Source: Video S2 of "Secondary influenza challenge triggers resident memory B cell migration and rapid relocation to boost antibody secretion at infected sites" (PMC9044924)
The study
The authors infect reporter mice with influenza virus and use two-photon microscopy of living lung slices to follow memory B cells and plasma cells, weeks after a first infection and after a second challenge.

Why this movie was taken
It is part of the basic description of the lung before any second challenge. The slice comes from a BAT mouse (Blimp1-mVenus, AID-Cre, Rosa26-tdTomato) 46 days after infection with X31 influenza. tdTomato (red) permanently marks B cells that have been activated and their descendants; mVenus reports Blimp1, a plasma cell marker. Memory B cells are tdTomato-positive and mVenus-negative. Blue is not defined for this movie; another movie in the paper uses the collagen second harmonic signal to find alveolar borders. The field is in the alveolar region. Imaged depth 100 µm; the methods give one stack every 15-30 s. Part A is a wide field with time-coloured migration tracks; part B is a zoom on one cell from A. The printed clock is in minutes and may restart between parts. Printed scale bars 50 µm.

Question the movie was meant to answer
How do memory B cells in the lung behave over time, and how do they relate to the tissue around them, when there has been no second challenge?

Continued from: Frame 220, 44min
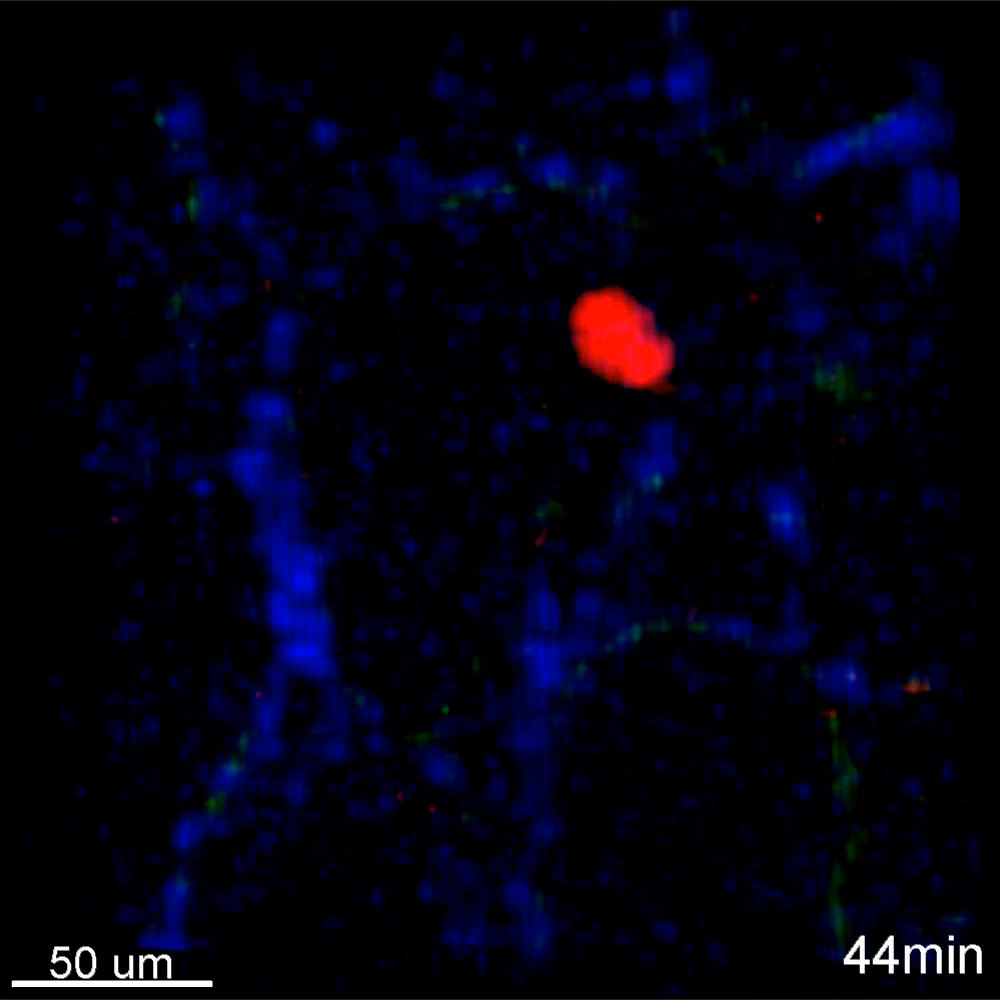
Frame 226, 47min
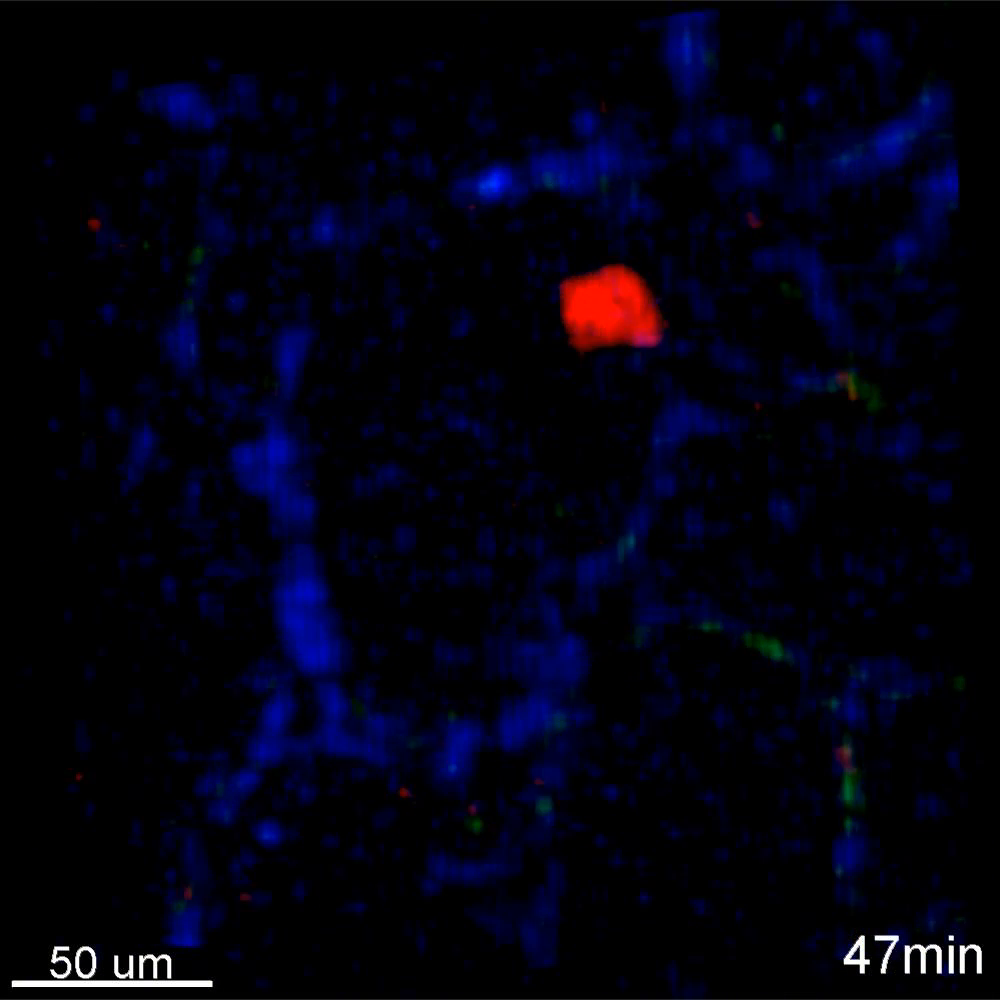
The memory B cell keeps edging along the alveolar wall line toward the collagen band above, but one stretch back toward the first limb interrupts the advance. Over the first 2 minutes it takes in its trailing point, rounds up and shifts about 2 µm upward (taking the cell as 9 µm). It then turns upright with a narrow top, and by about 47 minutes has become long, pinched at the waist, with its lower lobe reaching back toward the limb. Within the next half-minute it gathers itself into a broad, angular body at the upper position, so the lower end was probably pulled in by myosin contraction.

A patch of collagen signal overlaps the cell's lower side and then its waist. The cell may have been bending around or squeezing past a fine fibre, though depth overlap could look the same. Net gain is only about 3 µm, while the limb does not move up with it as a whole, so this is slow crawling. Obvious mVenus remains absent.

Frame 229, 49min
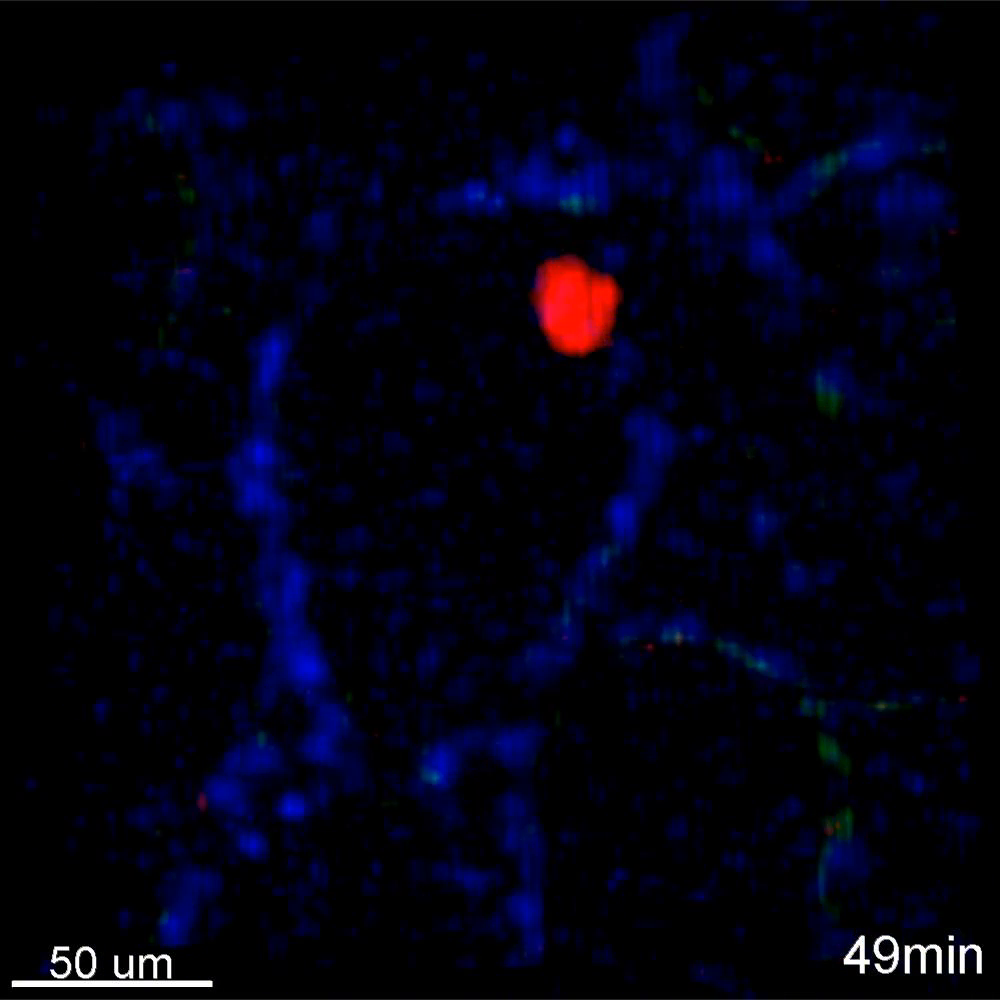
The memory B cell makes one last small shift below the upper collagen band, then goes back to reshaping in place. It first narrows into a tilted body with one lobe toward that band and another toward the side facing away from the large airspace, with a notch between them. Over the next minute its lower body fills out and its long axis turns upright, leaving a compact oval with a small side lobe still set off by a shallow cleft.

Its apparent shift toward the large airspace is about 3 µm (taking the cell as 9 µm), but the surrounding collagen drifts the same way by 1–2 µm, leaving about 2 µm for the cell itself. Nearly all of that comes in the first half-minute, as the lower corner is drawn in; after that its centre stays put relative to the tissue. Two competing actin-rich fronts could explain the notch, with neither pulling the body along; bending around a fine fibre is also possible, but no collagen strand clearly fills the cleft. The slow climb has therefore given way to another stall, again without obvious mVenus.

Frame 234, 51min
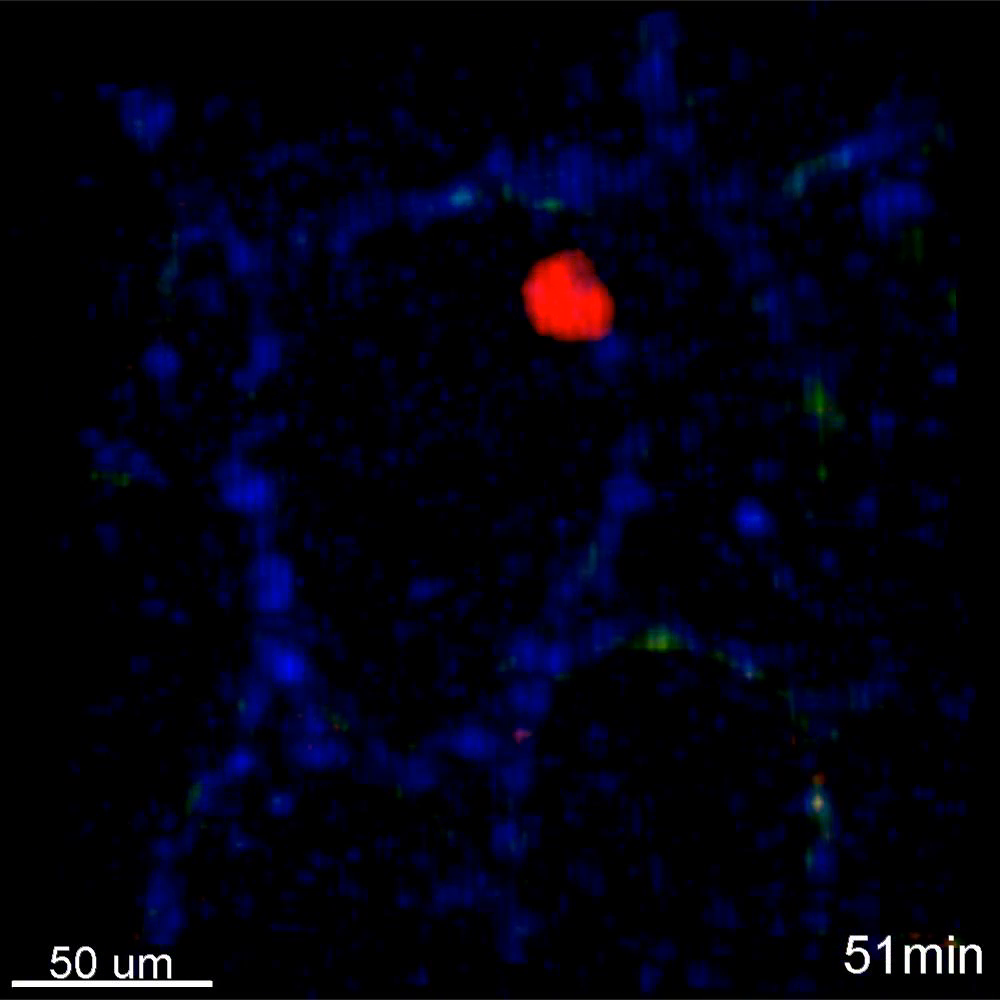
The memory B cell remains stalled below the upper collagen band, swapping one protrusion for another without crawling. It takes in the side lobe seen at 49 minutes within about half a minute, leaving only a small point at its lower edge, and becomes compact and almost square. At about 50 minutes it bulges on the opposite side, toward the large airspace, then absorbs that bulge too, broadens sideways and ends nearly round.

Its body shifts only about 1 µm (taking the cell as 9 µm), no more than the tissue drift. Lobes appearing on opposite sides favour short-lived, competing actin fronts over bending around a fixed fibre as the cause of the earlier notch. Myosin tension and adhesion probably keep any one front from winning. The cell closes the recording still near the alveolar wall and without obvious mVenus, supporting the view of resting memory cells as local, stop-and-go searchers; what they are sensing remains unknown.

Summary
Memory B cells that remain 46 days after influenza infection form a sparse tissue guard: tdTomato records their past activation, and absent obvious mVenus argues against plasma cell identity. In the wide view, about ten cells lie singly around airspaces and most stay within about one cell diameter. One cell waits about 7 minutes, nearly vanishes, then appears to run some 45 µm by 15 minutes and follows a septum until about 29. Another rocks back and forth by up to about 10 µm until about 34, then runs 30–35 µm along the same line by about 41. Both fade from view, probably into depth.

The close-up cell, about 9 µm wide, pulls through an hourglass shape onto the wall by 2 minutes and probes a collagen arch until 11. It stalls, backtracks between about 20 and 33, returns to the wall line by 40 and edges upward until about 47. It then stalls until 51. Relative to collagen, it ends about 14 µm from its 2-minute position and only about 7 µm from where it began. Actin fronts and myosin contraction probably drive this start-stop crawling, with adhesion or confinement holding the cell between moves.

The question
The movie answers this partly. Without a second challenge, most memory B cells wait or search locally, while a few make fast runs, in line with the movie's own title of limited mobility. They stay single, often change shape and show no obvious mVenus, although plasma cells in another movie of the study show it clearly. The wide view at 0–15, 29 and 44 minutes shows both behaviours. The close-up at 2, 20, 40 and 51 minutes shows one cell returning repeatedly to the same alveolar border.

The relation to tissue is less certain. Cells often track septa, but depth does not reveal whether they lie within the wall or on its surface, and their contacts are unlabelled. Another movie of the study, 24 hours after rechallenge, shows many long, winding tracks, so the local behaviour here looks like a resting state. Still, this is one field from one lung slice, and it cannot show how typical the mix of waiters and runners is.

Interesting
1. Local behaviour and running look like switchable states: one cell rocked along a line until about 34 minutes, then ran along it. The run may begin when one of two alternating fronts persists. I am fairly sure of the switch, unsure of the cause; local signals or internal cycles could trigger it. Longer, deeper imaging of many cells, with chemokine receptor blockade, could test it.

2. The close-up cell revisits one wall region and later climbs where collagen signal is weak. It may follow stromal or epithelial cells, or retained antigen, rather than strong collagen. Confidence is low, since this is one cell. Labelling septal cells, vessels and viral antigen, then comparing paths with randomised ones, could test it.

3. Shape change is often uncoupled from travel, as at 11–17 and 48–51 minutes, when lobes form and vanish with little net crawling. Competing fronts may let a cell sample neighbours while staying put. I am confident in the uncoupling, but sampling is a guess. Actin and calcium reporters, with integrin or myosin inhibition, could test it.

